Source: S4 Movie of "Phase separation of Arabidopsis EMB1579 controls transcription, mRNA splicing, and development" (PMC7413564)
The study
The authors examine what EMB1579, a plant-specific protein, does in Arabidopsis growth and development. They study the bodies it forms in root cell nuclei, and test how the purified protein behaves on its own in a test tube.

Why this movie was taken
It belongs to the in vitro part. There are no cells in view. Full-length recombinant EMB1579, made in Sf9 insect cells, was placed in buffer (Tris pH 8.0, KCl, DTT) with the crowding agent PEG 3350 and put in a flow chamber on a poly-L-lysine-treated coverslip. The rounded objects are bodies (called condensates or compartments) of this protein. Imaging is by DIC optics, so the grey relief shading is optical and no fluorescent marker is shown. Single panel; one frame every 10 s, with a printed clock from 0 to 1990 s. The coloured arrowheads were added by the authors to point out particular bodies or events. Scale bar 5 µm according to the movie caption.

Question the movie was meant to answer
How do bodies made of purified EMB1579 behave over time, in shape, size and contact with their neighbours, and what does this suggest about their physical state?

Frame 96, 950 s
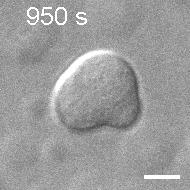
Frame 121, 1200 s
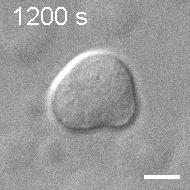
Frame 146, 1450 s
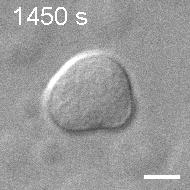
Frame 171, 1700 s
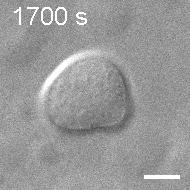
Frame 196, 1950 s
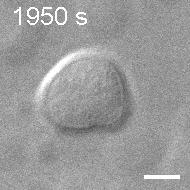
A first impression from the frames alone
Rounding nearly stops while the body is still D-shaped. Seen: the first merger's dip was nearly gone by about 200-240 s, but the last saddle shallowed only slowly and the body kept two tight curves joined by a straight side for more than 1000 s. Known: surface tension should drive protein away from tightly curved regions in a simple liquid. Inference: size differs too little to explain the slowing, so the protein may age and stiffen within about half an hour, or its edge may be pinned to poly-L-lysine. The same object appears to flow early and then resist, which a single liquid label does not capture.

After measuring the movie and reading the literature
Merged protein drop stops rounding while D-shaped
In the one merged drop filmed, the dent left by the third merger filled about six to ten times more slowly than the dent left by the first and was not gone after 18 minutes; sticking to the glass and stiffening of the protein are both possible causes, and neither was tested.

The tests that would give the cause were not done in this movie: there is no non-stick glass, no side view and no set of drops of known age. What follows concerns one body, with two of its three mergers timed.

Seen. The dip left by the first merger falls from 4.4 pixels to 0.6 with a time constant of 70-110 s. The dip left by the third starts at a similar depth, about 3.9 pixels, and falls with a time constant near 450 s, or 1070 s if no residual is allowed. After frame 150 it stays near 1.8-2.0 pixels. The same measure on smooth sides of the same body gives 0.15-0.48, and added blur barely changes the depth, so the leftover dip is real. The two dips were traced on different edges, and focus jumps at frames 91-92, just before the slow phase is measured.

One correction: the body was already not round at 320-380 s. Early on a dip healed; a whole drop did not become round.

After drift correction, the notch advances 3-4 pixels between frames 98 and 197, while 7 of 13 outline directions, both tight corners among them, move a pixel or less. Against a fully held outline, the three upper-left directions move 1.6-2.2 pixels outward, and background features disagree on the drift by up to 3 pixels. Fine relief inside the body travels with the background and is recognisable after 600 s (r about 0.7; controls up to 0.33).

Inferred. I favour a drop adhering to the poly-L-lysine coverslip, its edge held except where the notch spans free glass, at about even odds. Ageing is next: relief lasts longer late, and published bleaching recovery plateaus near 65%. But relief already persisted early (r=0.68 over 120 s), and it was lost once, at frames 36-48, around the second merger, which speaks against a body held throughout. Small bodies in other figures, also on poly-L-lysine, are mostly round, so the coating does not deform every body.

The paper reports spherical, fusing, liquid condensates. Fig 2K ends on the notched body without comment, and I found no rounding rate in the passages read. Arrested aspherical condensates are known from simulation and ageing work (PMC8924231), and adhesion to glass is a known confound (PMC10888978). What is left is a timed single case. It would be settled by the same fusion on passivated glass, using fresh and half-hour-old drops.

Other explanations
1. Ageing or gelation within about 30 min as main cause: about 30%. For: 6-10x slower dip with a residual that survives the control; relief kept better late (r 0.67-0.79 at 200-250 s against 0.46-0.50 early); FRAP plateau near 65% (Fig 2N). Against: early comparison mixes in fusions and focus changes; relief persisted early too. FRAP half-time 2.61 s is for other, labelled bodies and does not decide this.
2. Static gel-like scaffold with a mobile fraction from the start: about 15%. For: relief persists from frame 4; incomplete FRAP recovery. Against: relief may be the glass-facing surface; first dip healed in 70-110 s.
3. Geometry or optics as sole cause: about 5%, lowered by a check (blur and smooth-side controls). Left over: lobes at different depths, refocus at frame 92, different edges for the two dips.
4. Free drop of constant viscosity: disfavoured; the corners did not visibly retract in about 1000 s.

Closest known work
Nearest opened: PMC8924231 (passages): simulations in which bonds strengthen faster than fusion and give aspherical arrested condensates, with experiments cited on reduced fusion in aged condensates. Same shape outcome; differs in being simulation, no glass, other proteins. PMC10888978 and PMC11145189 (passages): condensates adhere to and spread on glass, which can alter material properties; other proteins; no D-shaped arrest in what I read. PMC7413564 (passages): same experiment, fusion only. PMC8514506 and PMC11788481: abstracts only (viscoelastic fusion; sticker-driven arrest). Left as new: only the timing of two dips and the residual shape in one EMB1579 body.

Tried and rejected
Closed-contour trace: jumps where DIC contrast vanishes. First notch tracer with a short angular window missed the early dip, replaced. Outer-edge gradient: noisy, though it gives a similar 482±163 s. Spliced or repeated frames: none found by frame difference. Camera pattern as source of relief: rejected. Defocus blur as source of the residual dip: rejected by a check. Rising relief persistence as proof of ageing: rejected, early frames persist too. My first title, 'stuck to glass', was withdrawn because contact was never shown.

